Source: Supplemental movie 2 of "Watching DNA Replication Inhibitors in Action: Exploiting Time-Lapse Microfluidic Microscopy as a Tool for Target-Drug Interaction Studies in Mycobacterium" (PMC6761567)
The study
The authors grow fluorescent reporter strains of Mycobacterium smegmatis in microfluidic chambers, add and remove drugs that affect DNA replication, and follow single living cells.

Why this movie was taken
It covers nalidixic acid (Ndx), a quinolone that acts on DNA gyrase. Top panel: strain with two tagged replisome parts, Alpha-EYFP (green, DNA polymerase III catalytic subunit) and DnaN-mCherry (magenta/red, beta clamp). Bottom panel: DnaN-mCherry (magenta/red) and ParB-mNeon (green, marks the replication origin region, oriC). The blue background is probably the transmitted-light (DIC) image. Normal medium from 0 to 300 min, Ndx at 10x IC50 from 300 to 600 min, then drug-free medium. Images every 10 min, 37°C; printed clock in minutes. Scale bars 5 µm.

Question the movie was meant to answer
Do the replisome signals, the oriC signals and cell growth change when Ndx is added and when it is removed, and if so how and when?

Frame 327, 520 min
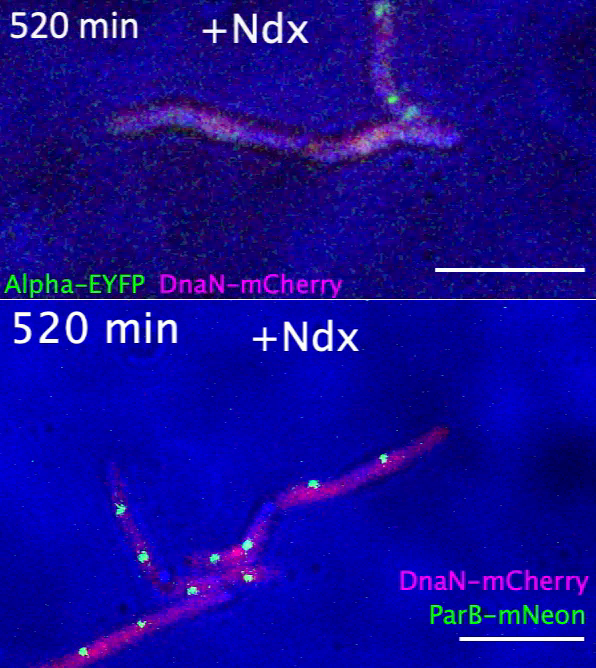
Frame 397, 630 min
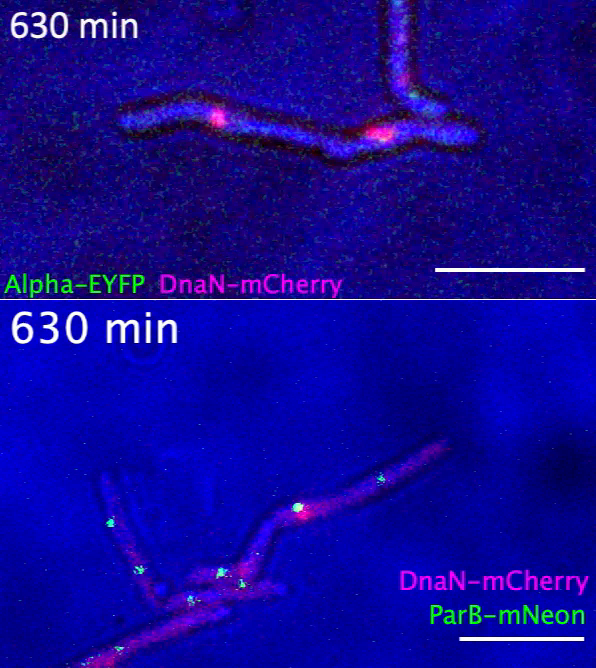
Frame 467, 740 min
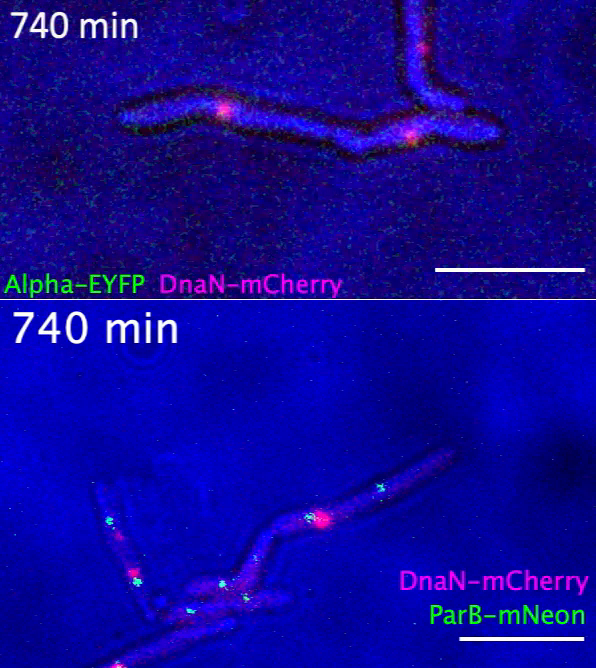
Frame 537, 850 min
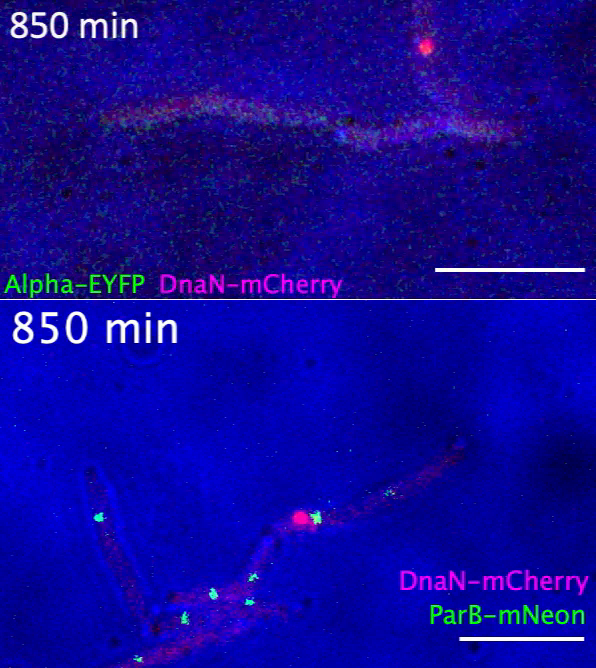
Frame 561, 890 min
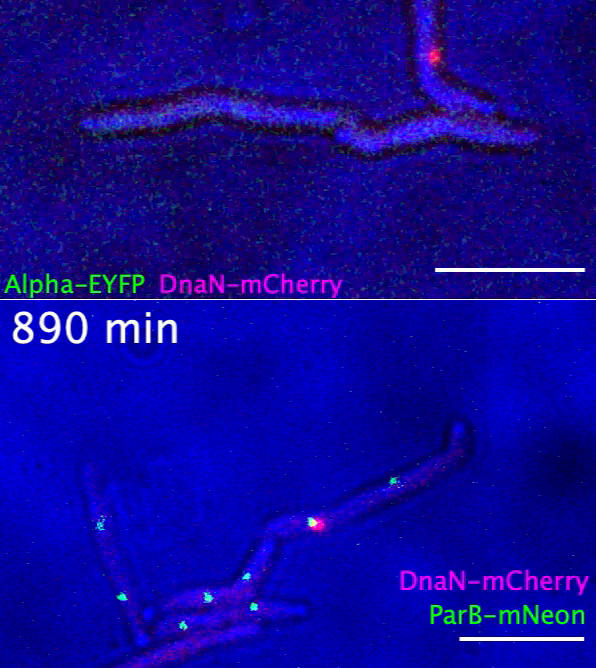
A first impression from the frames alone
One clamp cluster persists about 270 min after washout beside an origin that never visibly splits. DnaN gathers here at 620 min and is still present at 890 min. That is more than twice the drug-free round of about 100-110 min in this strain, in which ParB split within about 20 min of clamp loading. The focus is large and strong, and it sits now on one side of its origin, now on the other, so it is mobile and not fixed at the origin. A normal replisome should have duplicated the origin or finished. Candidates are a fork stalled on damage, clamps left behind during repair, repeated abortive initiation, or clamps recruiting mutagenic repair factors. In mycobacteria, ImuB is known to bind the clamp as part of the DnaE2 mutasome, but nothing here shows that it does so in this cell.

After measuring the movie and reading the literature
Long-lived clamp cluster beside an already copied origin
After nalidixic acid was washed out, 1 of 6 DNA-clamp clusters scored in this movie lasted at least 270 minutes without a break; its origin did not split, but that origin had already been copied before the drug, so a slow or stalled restart fits, as the paper plots for another cell, although repair is not excluded.

First, what could not be tested: nothing in this movie shows whether the long-lived focus makes DNA, because this strain carries no polymerase or repair label. The mechanism is therefore inferred.

The observation holds, for one cell. After nalidixic acid was washed out, a clamp focus formed near the bend at 620 min and was present at every time point to the end at 890 min. It is 1 of 6 scored foci here that persisted unbroken for 200 min or more; others lasted about 70-150 min, and one in the vertical cell was seen intermittently over about 220 min. In the only other nalidixic-acid panel, two foci lasted about 70 and 40 min and two were cut off by the end. Nearby ParB stayed single in 30 of 30 samples.

The first reader took the unsplit origin as abnormal. Tracking backwards shows otherwise: DnaN loaded at 210 min, ParB split by 220-230, and the replisome lay between two ParB spots until the drug came. Those two spots persisted through treatment. They are, by inference, sister origins of a partly copied chromosome, so a resumed fork would not split them again.

Three measurements count against a plain restart. The round was already about 90 min into a normal 119 ± 16 min, yet the focus lasted at least 270 min. The pair moved no further apart (86 px at the start, 86 px at the end). And the focus lay between the pair in only 19 of 30 samples, at the bend-side spot in 3 and outside in 8, mostly at 800-860 min; before the drug it was between its ParB spots in 8 of 8. So I favour a slow or stalled restart at 0.6, and give clamps held on damaged DNA 0.27. M. smegmatis clamp foci do increase and overlap ImuB after mitomycin C (PMC10421592). An aggregate is unlikely but not strictly excluded, since the display is saturated.

The source paper covers most of this. It reports replisomes returning to the same site in about 70% of cells and origins staying close until very late. Figure 3B plots one focus for about 200-270 min between two unsplit ParB tracks, then its end and new rounds; the other cell in that kymograph had a shorter one. I read the supplement and opened Figures 1, 3 and 5. I found no stated lifetime for these foci. What remains is a second, longer and unresolved example, which is worth counting across cells but is not a discovery.

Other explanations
1. Clamps on damaged or gapped DNA with little synthesis (about 0.27; overlaps with a stalled restart). For: duration, no separation of the pair, excursion outside the pair; M. smegmatis DnaN foci increase after mitomycin C and overlap ImuB (PMC10421592). Against: no repair marker; the authors argue Ndx cleaves mycobacterial DNA poorly.
2. Two successive normal rounds (about 0.05). No gap at 10-min sampling, usual gap 27 ± 10 min, no ParB split.
3. Repeated abortive initiation (about 0.04). One ParB peak in 30 of 30 samples; abortive foci under griselimycin did duplicate ParB and lasted 39 min. Splitting below resolution is not excluded.
4. ImuB/DnaE2 mutasome: a sub-case of rival 1, untested.
5. mCherry aggregate or display artefact (about 0.04). Saturated display and a single long-lived bright body are what an aggregate would give; against it, the focus forms at the interrupted site within 20-30 min of washout and similar foci nearby dissolve. Not strictly excluded.

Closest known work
Nearest: PMC6761567 (source, opened), same drug and strain, Figure 3B. Left as new: only a second example, at least 270 min long and unresolved, with the focus passing outside its ParB pair.
PMC10421592 (opened): M. smegmatis mCherry-DnaN foci after mitomycin C overlap ImuB; different drug, no ParB, no single-focus lifetime in the passages read.
PMC8069432 (opened): gyrase ATPase inhibitor lengthens the DnaN C period to 168 ± 41 min, during exposure.
PMC4284645 (opened): E. coli clamps unload in about 195 s each and within about 5 min of termination, so leftover clamps alone would not last unless reloaded.
PMC5293282, PMC10287930, PMC13254535: search results only, not opened.

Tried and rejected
My first draft said the focus forms between the two ParB spots; measured, it does so in 19 of 30 samples only, so that claim was narrowed. Listing all red peaks was too noisy. My frame-change index splits some time points; times use the frame-to-clock ratio, so one or two samples repeat a time. Brightness trends were dropped because of saturation. Cell length was dropped because the tip search was cropped and noisy. Some lifetime windows clipped or missed top-strain foci, so the top-right lifetime is by eye. The lower-left cell leaves the field and was not scored.

